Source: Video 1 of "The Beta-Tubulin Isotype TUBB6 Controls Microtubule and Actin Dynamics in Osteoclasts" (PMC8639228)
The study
The authors work on osteoclasts, the giant multinucleated cells that resorb bone, derived from the mouse RAW264.7 cell line with RANKL. They knock out the gene for one beta-tubulin isotype, TUBB6, with CRISPR/Cas9 and examine the microtubules and actin of wild-type and knockout osteoclasts.

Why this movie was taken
It is one of a pair, wild type (video 1) and Tubb6 knockout (video 2). From the file order this should be the wild-type control; no genotype is printed in the frames. The live osteoclast expresses EB1-GFP, which binds the growing plus ends of microtubules and appears as short comets, shown here dark on a light background. Blue lines are comet tracks drawn by the u-track software (minimum track segment 10 frames, gaps of up to 4 frames closed). Single panel, spinning disk confocal, 100x objective, 37°C, one image per second for 2 min. The clock is min:sec; the frame is 68 µm across.

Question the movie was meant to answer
How do growing microtubule ends behave in this osteoclast: how fast, for how long and how far does each one grow?

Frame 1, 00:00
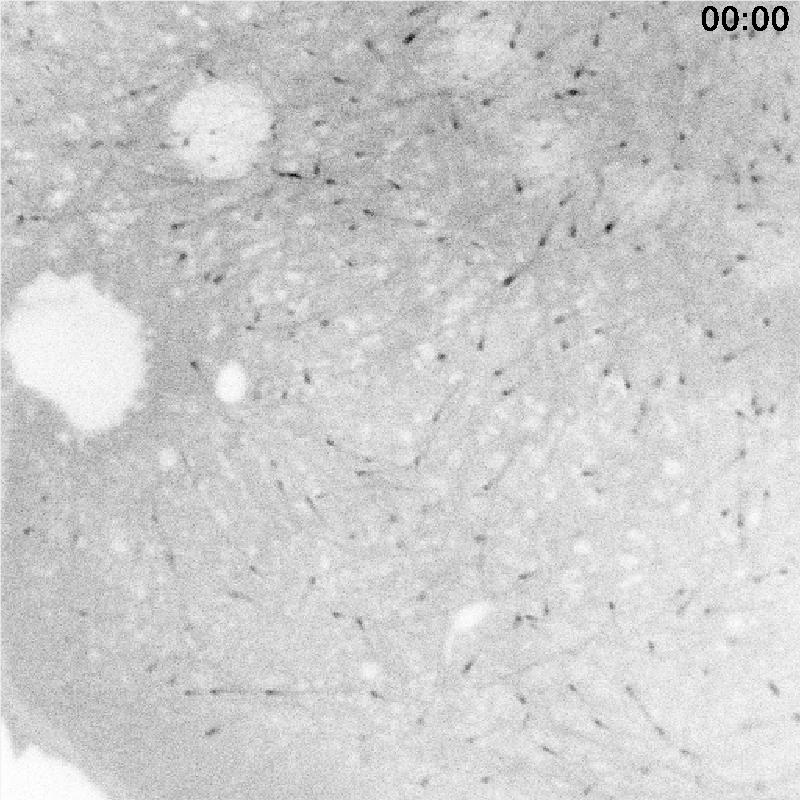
The osteoclast, a giant cell formed by fusion of macrophage-like precursors, is growing microtubules throughout the cytoplasm in view. Microtubules lengthen by adding GTP-tubulin at their plus ends. EB1 recognises the nucleotide state of this fresh lattice and falls off as GTP hydrolysis matures it, so each roughly micrometre-long EB1-GFP comet marks an end that is growing now; a pausing or shrinking end loses its comet. In osteoclasts, microtubules also help organise the podosome belt and the traffic needed for resorption. The movie tests how fast, how long and how far ends grow here, as the probable baseline for cells lacking TUBB6.

Well over a hundred comets are scattered with mixed orientations and no single radial focus, which fits a cell with many nucleation sites, though one frame cannot locate them. Faint EB1-GFP along the lattice reveals some microtubule shafts: two comets share one curved path, and others line up on a long straight one, suggesting growth along bundles or existing microtubules. Diffuse EB1-GFP fills the cytosol. The sharp-edged empty areas are probably gaps or large vacuoles. Several paler round areas, about 6-9 µm wide and crossed by comets, lie in the upper cytoplasm; they are probably some of this multinucleated cell's nuclei, which would displace cytosolic EB1-GFP, although vacuoles beneath the comets remain possible. Growth direction and speed await later frames.

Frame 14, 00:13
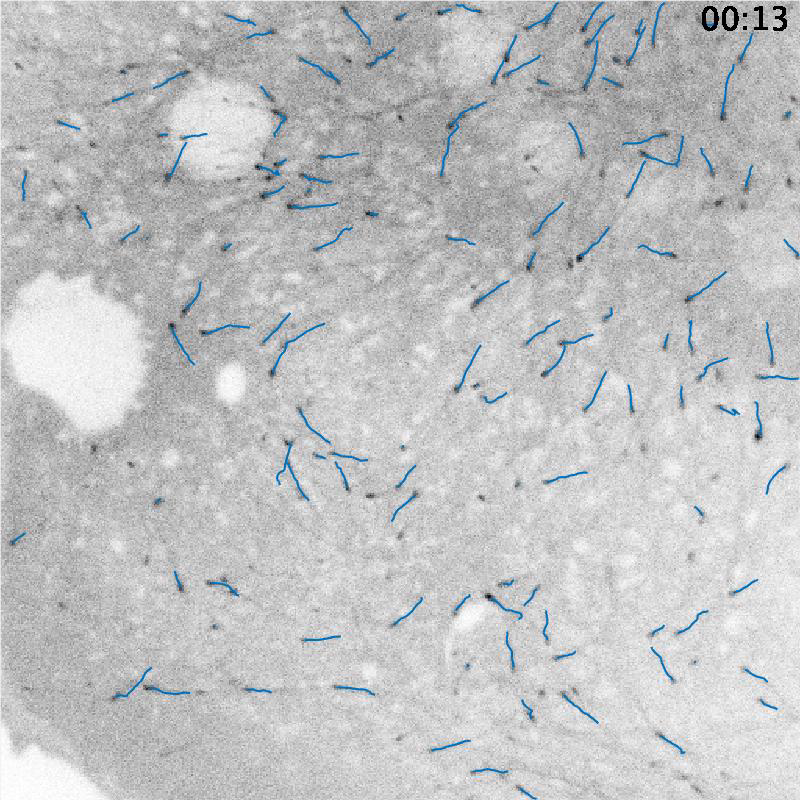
Microtubules elongate steadily across the osteoclast, and many plus ends keep growing through the whole 13 s. Ends that can be followed throughout mostly advance 2.7-4 µm, about 0.2-0.3 µm/s or roughly 15 µm/min. One end in the upper cytoplasm is faster, covering over 4 µm in about 10 s before its comet disappears; it probably paused, began shrinking or left the focal plane. Lines lengthen here because tracking builds up history from the first frame, not because growth increases, and the 10-frame minimum omits brief growth.

Motion refines the earlier "mixed orientations": neighbouring ends often share a heading, largely leftward in all parts of the cytoplasm in view, with a minority going elsewhere. Along the long straight shaft, separate comets follow one another the same way, supporting a bundle of parallel polarity or new growth guided by older microtubules. Such alignment would give motors a consistent direction for transport. Other ends grow across the pale round region, so microtubules pass over or under that organelle.

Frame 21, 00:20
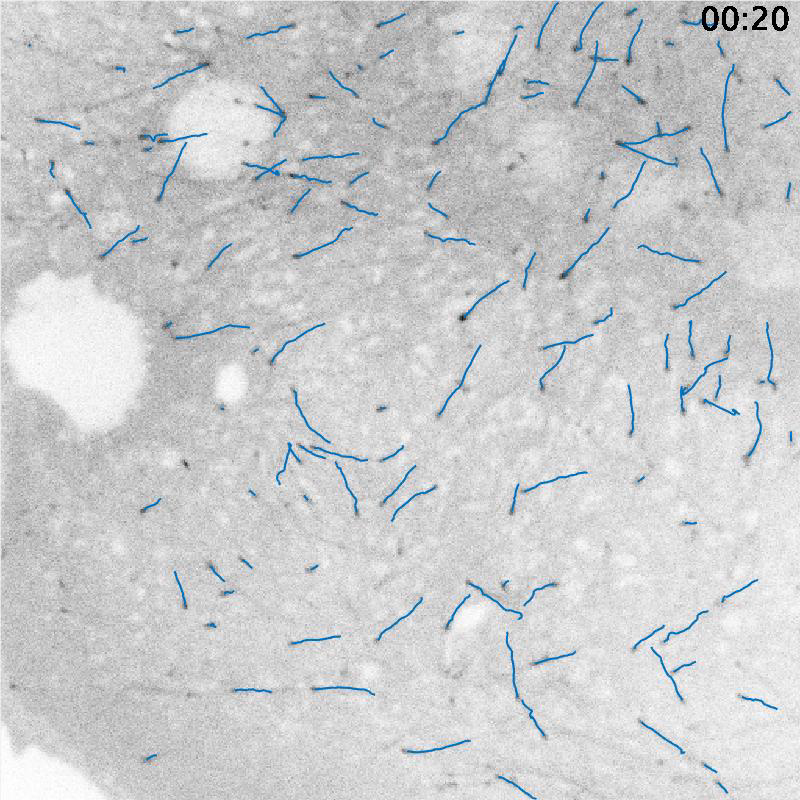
Plus-end growth is in rapid turnover, with some ends continuing while others stop and new ones start. Surviving comets mostly advance 1.3-2.2 µm in 7 s, or roughly 0.2-0.3 µm/s, and the slowest tenth less than 1 µm, so growth rates differ among ends within this one cell.

Tracks usually vanish within a second or two of ending, and new short ones appear. The number of lines is much as at 00:13, which suggests that starts and stops roughly balance. Lost comets probably reflect catastrophe or pausing, or exit from focus; new ones may be nucleation or rescue, which EB1 alone cannot distinguish.

On the long straight shaft the leading comet is lost while two followers keep growing the same way. In the upper cytoplasm, however, two neighbouring ends grow in opposite directions along nearby paths, so polarity is locally mixed.

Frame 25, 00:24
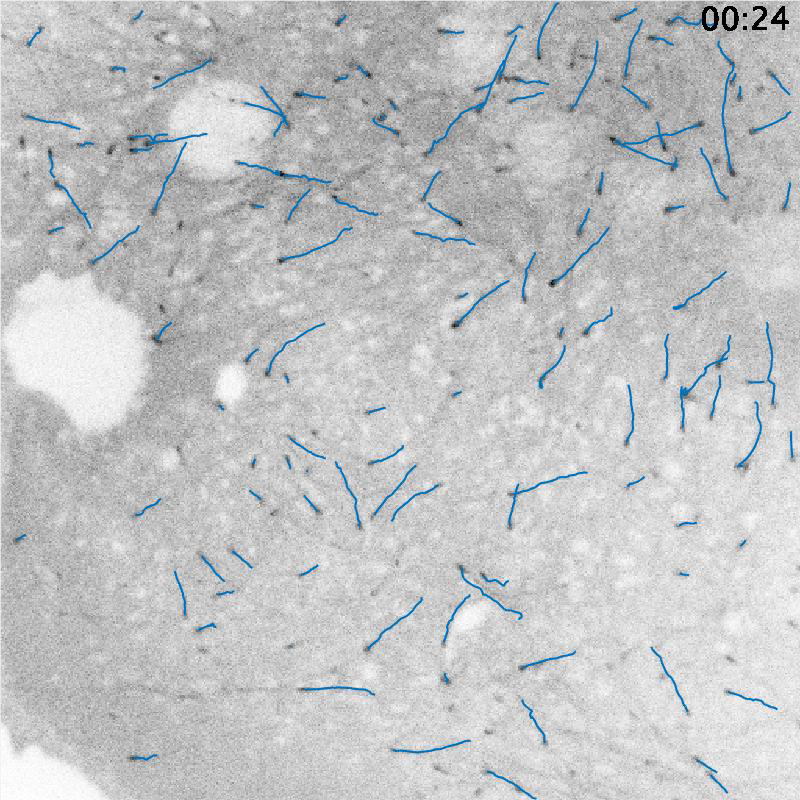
Plus-end growth keeps its pace while individual ends turn over, so the dynamics look steady. Surviving comets mostly advance 0.9-1.5 µm in 4 s (about 0.2-0.4 µm/s), including those in neighbouring cytoplasm, so the spread in rate probably reflects local differences between ends rather than a cell-wide change.

At the margin of the large empty area, one long-growing microtubule loses its comet a few micrometres short of the edge, while a neighbour still grows toward that edge. The first stop therefore cannot be blamed on contact with the margin; spontaneous catastrophe, a pause or loss of focus remain possible. Another end bends along the side of a small vacuole-like space as it grows, which suggests that the organelle deflects it.

On the long straight shaft only one of the two followers remains, yet the faint lattice ahead persists, so losing a comet did not remove that bundle. Below the pale round region, two ends advance in file along nearly one line, further evidence for shared paths.

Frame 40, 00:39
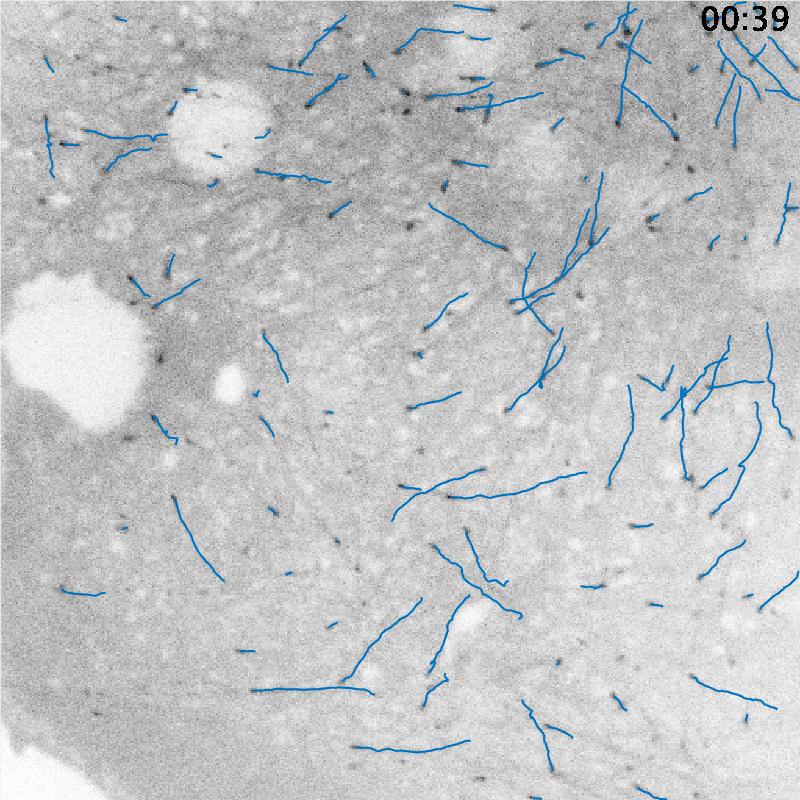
Plus-end growth stays fairly constant in rate but differs widely in how long it lasts: many ends from 00:24 have lost their comets, while a persistent minority keeps going. Survivors mostly cover 2.3-4.5 µm in 15 s (roughly 0.15-0.3 µm/s). One central microtubule's growth track now spans about 11 µm.

Shared paths gain support. Near the pale upper nucleus-or-vacuole, newer ends grow along almost the same line as an earlier comet, and the last follower on the long straight shaft adds about 4 µm along it. Older lattice or actin probably guides them. Where that upper route meets another microtubule's path, the other end bends and continues growing, so crossing need not cause catastrophe. Polarity is mixed in the centre too, where two ends grow past each other in opposite directions.

The end that was approaching the large empty area loses its comet about a micrometre from the margin, so an effect of that edge is possible but unproven. From about 00:31 another end, never given a track, appears about 3 µm from the same margin and grows beside it for over 2 µm, coming within 2 µm, so growth can continue close to the edge when it runs along it.

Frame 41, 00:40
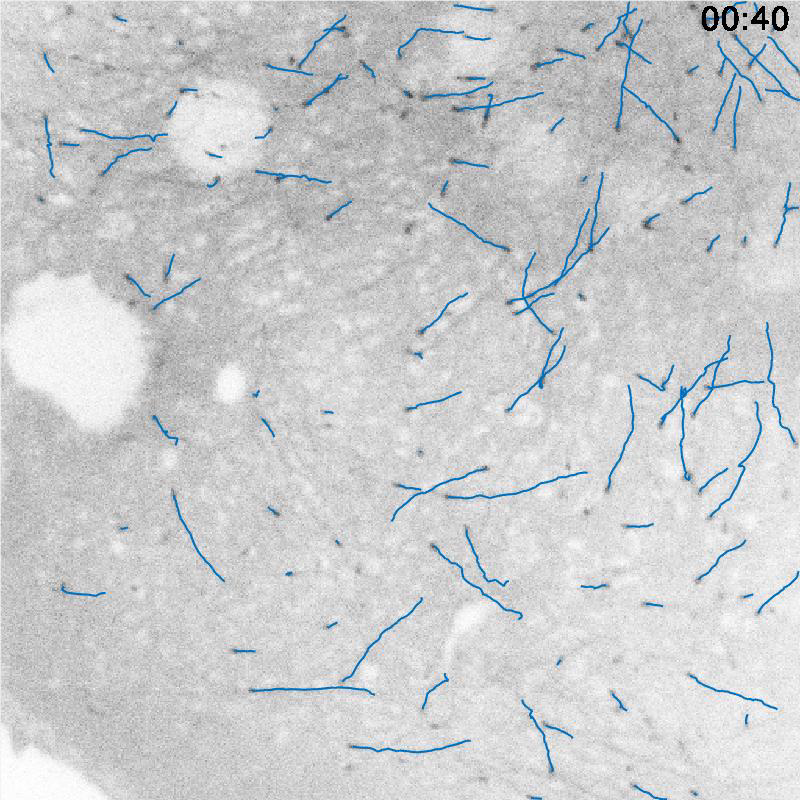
Most plus ends simply continue growing, and a few stop. Surviving comets move about 0.2-0.4 µm in this second, matching earlier rates, although a single one-second step is too noisy to show real acceleration.

Two microtubules end growth runs of different lengths. Beside the small, sharply bounded vacuole-like space, a comet fades after a displayed path of nearly 5 µm. In the lower cytoplasm, the track running past the elongated pale space disappears after about 7 µm. Neither is rejoined by the gap-closing step, which favours a real stop or departure from focus over a brief missed detection.

The untracked end growing beside the large empty area becomes faint, but comets as a whole are fainter in this frame and this one had already dimmed and recovered about 2 s earlier. Its dimming is therefore probably a fluctuation in focus or signal rather than catastrophe. Another end near that edge keeps a distinct comet.

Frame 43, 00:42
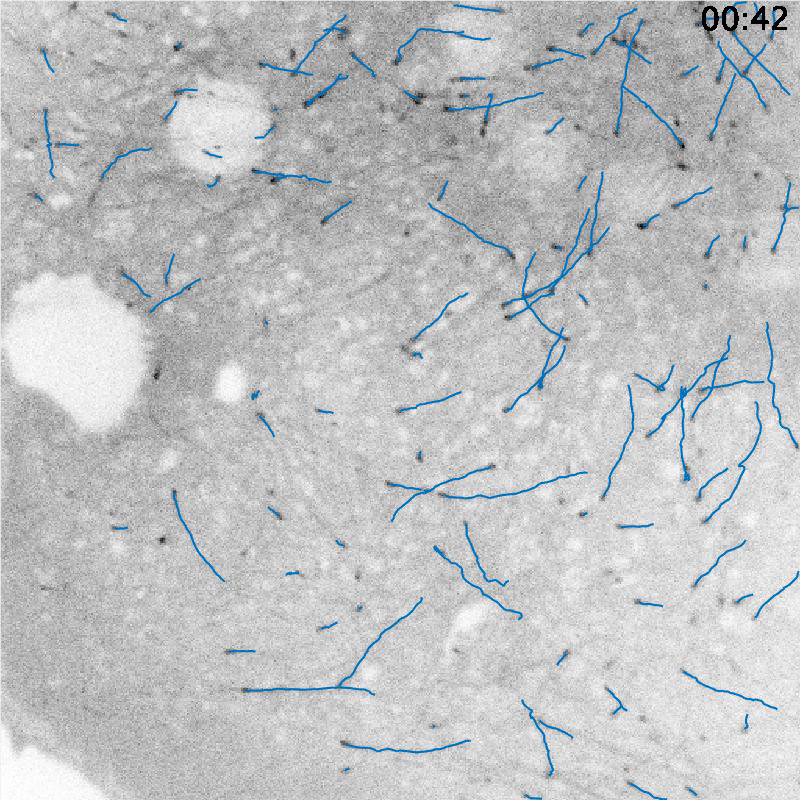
Most plus ends keep polymerising at the established pace, mostly 0.4-0.7 µm in 2 s, so the osteoclast's growth regime is unchanged. The central microtubule with the long run adds a little more. Two other long-growing ends, in the lower-left and lower-central cytoplasm, hardly advance, so they may be pausing. Comets look darker overall, but so does the cytosol, so this is not evidence of extra EB1 binding.

Beside the pale upper nucleus-or-vacuole, a 7 µm run ends. The neighbouring curved track stops advancing while faint lattice continues its arc beyond, so that end had probably been following an older microtubule.

Beside the large empty area, the untracked end that had dimmed at 00:40 is distinct again and about 1 µm farther along. It is one continuous run, now near 4 µm long over about 11 s, held roughly 1.5 µm from the margin and parallel to it. Microtubules can thus keep growing close to this edge when their path follows it, and a one-frame loss of EB1 signal there did not mean a stop.

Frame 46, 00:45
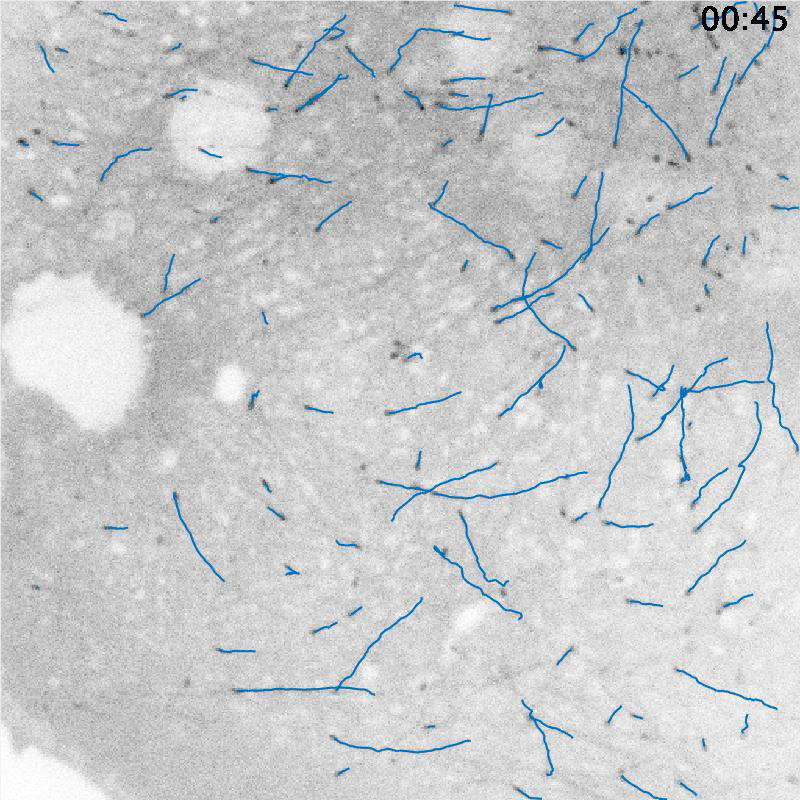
Microtubule plus ends keep polymerising at the established rate while individual runs turn over. Many surviving comets advance 0.5-1 µm in 3 s, and the central long run is now about 13 µm. Several runs end in the upper-right and central cytoplasm, while a new comet starts growing between the pale upper organelle and the large empty area, by nucleation, rescue or entry into focus.

At the margin of that empty area, two ends differ. The untracked end that had grown alongside it since about 00:31 becomes faint at 00:44 after roughly 4-5 µm, without having met the margin. A neighbour heading straight at the edge adds roughly 0.7 µm and comes within a micrometre of it, still carrying EB1. Local state or focus, rather than the edge alone, probably decides.

In the centre, a run of about 6 µm loses its track, yet EB1 remains at that spot and resolves into two weaker foci. Neighbouring ends probably overlap there, so the track's end need not mean catastrophe, and some measured growth lengths may be underestimates.

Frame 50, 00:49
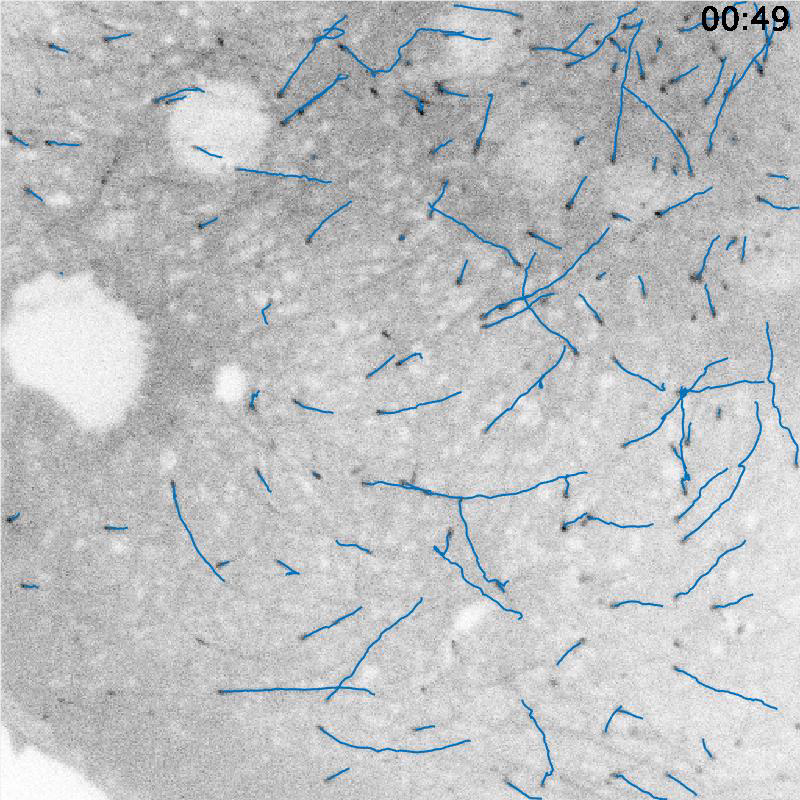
Microtubule growth keeps its pace and spread: surviving plus ends advance roughly 0.6-1.9 µm in 4 s (about 0.15-0.5 µm/s). Two ends lying about 1 µm apart in the upper-central cytoplasm grow in parallel at nearly the same rate, as expected if they follow one local bundle or shared guide.

In the centre, the cluster of EB1 foci seen at 00:45 separates. One end grows down and away, while another moves off on a diverging path. This supports the idea that overlapping ends, rather than catastrophe, had confused tracking there.

At the large empty area, the end that reached the margin barely advances and loses its track within about 3 s. A neighbour roughly 2 µm short of the margin loses its track at about the same time, so the edge cannot explain both. Long runs also end far from any edge, including one of about 11 µm in the right-central cytoplasm, consistent with stochastic catastrophe, pausing or loss of focus.

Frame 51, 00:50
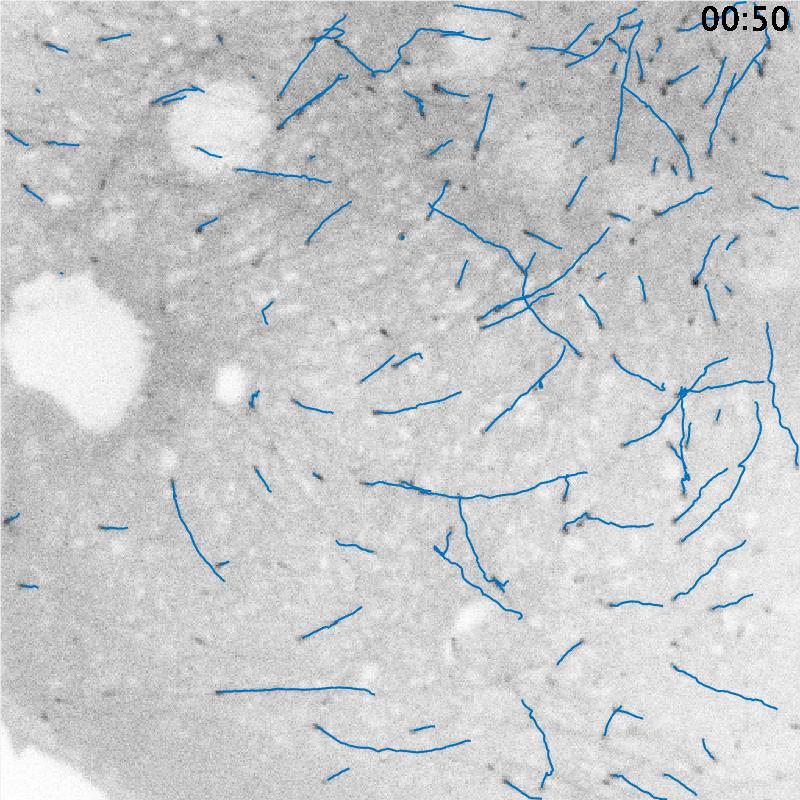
Most plus ends simply continue polymerising, mostly advancing 0.2-0.4 µm in this second, so the growth regime is unchanged. In the lower cytoplasm, one microtubule ends a tracked run of nearly 12 µm. This end had slowed at about 00:42 and then crept across the long straight shaft, so its run ends within a micrometre beyond that crossing, well away from any cell margin. It had no distinct comet even at 00:49, so EB1 was probably lost slightly before its track vanished, through catastrophe, pausing or loss of focus. An effect of meeting the shaft is possible, although other ends cross microtubules and keep growing.

Just below the pale upper nucleus-or-vacuole, an 8 µm track neither lengthens nor carries a distinct comet at its end. Gap closing may be carrying it across a brief pause or missed detection; if so, some recorded growth lifetimes include interruptions.

A weak EB1 focus appears about 2-3 µm from the large empty area, but one frame cannot establish that a new end is growing there.

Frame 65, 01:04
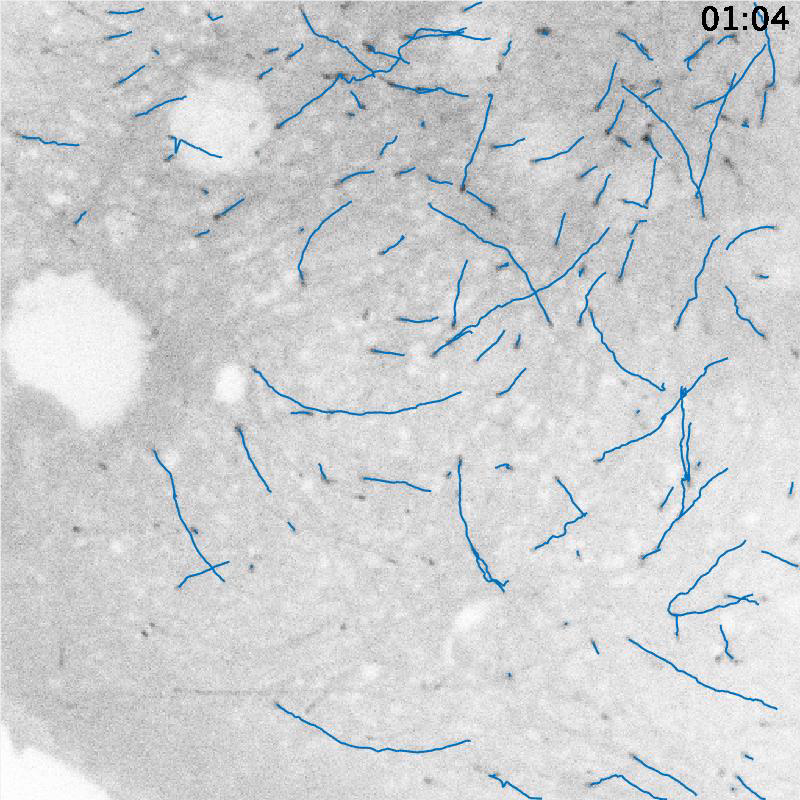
Microtubule growth stays at about 0.2-0.3 µm/s, and the most persistent ends now show how far one run can go. The long central run, already growing at 00:00, gains about 5 µm to reach roughly 18 µm, while its parallel neighbour stops within a few seconds. Shared guidance therefore does not synchronise their lifetimes. Another end in the upper-central cytoplasm adds about 5 µm straight across that long path, again showing that crossing need not trigger catastrophe. The lower-left end that had nearly stopped at 00:42 has resumed, adding about 3 µm and bending round a small pale vacuole, so a pause need not end in catastrophe.

In the lower cytoplasm, a straight run of nearly 16 µm, also under way since 00:00, ends around 01:00, yet faint EB1 lattice still marks its route. That end may have paused, or it grew along an older microtubule or bundle that remains. In the left-central cytoplasm, a follower grows onto its leader's starting point, so the apparent single arc is two runs end to end on one path.

Beside the large empty area, the weak focus of 00:50 was a real end: EB1 persists there for several seconds, moves along the margin and earns a track before fading.

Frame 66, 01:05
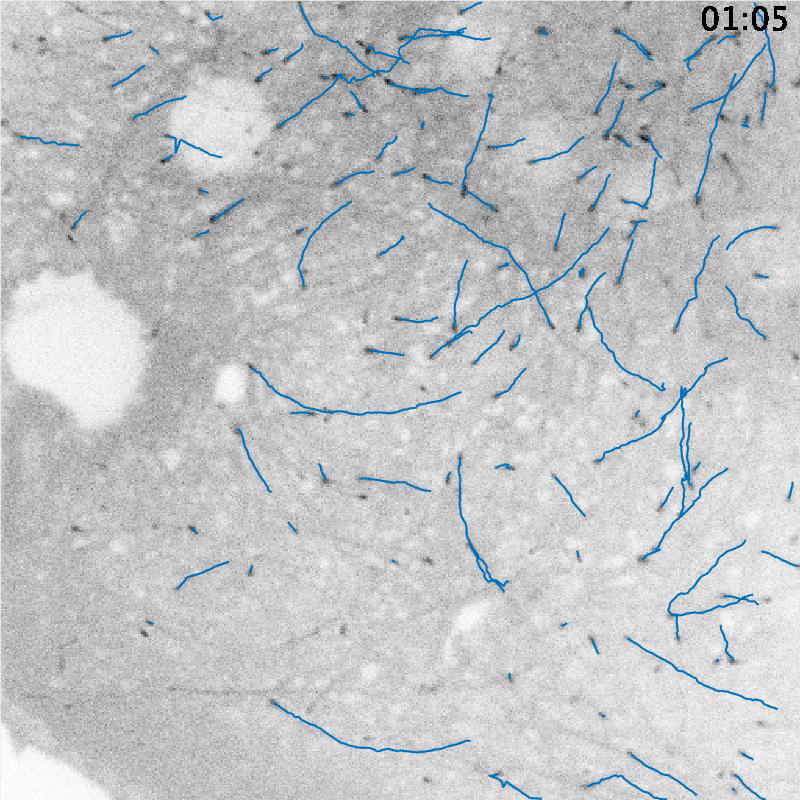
Most plus ends keep polymerising at the established pace, although a one-second step is too noisy to show real changes in rate. The leading end of the left-central arc adds roughly 0.5 µm and now grows past the side of the small vacuole-like space without losing its comet. In the lower cytoplasm, the end of another long arc gains about 0.6 µm and comes within a micrometre of the faint long straight shaft. It may join that bundle, but it could also cross it.

Two microtubules end tracked runs of about 13 µm, one in the left-central cytoplasm and one in the upper right. The first had no distinct comet even at 01:04, so growth probably stopped, or left focus, slightly earlier. Where the second had crossed a neighbour's path, that neighbour still grows, so their fates are independent.

Beside the large empty area, an EB1 focus under 1 µm from the margin persists without moving; this could be a stalled end or a non-growing EB1 spot.

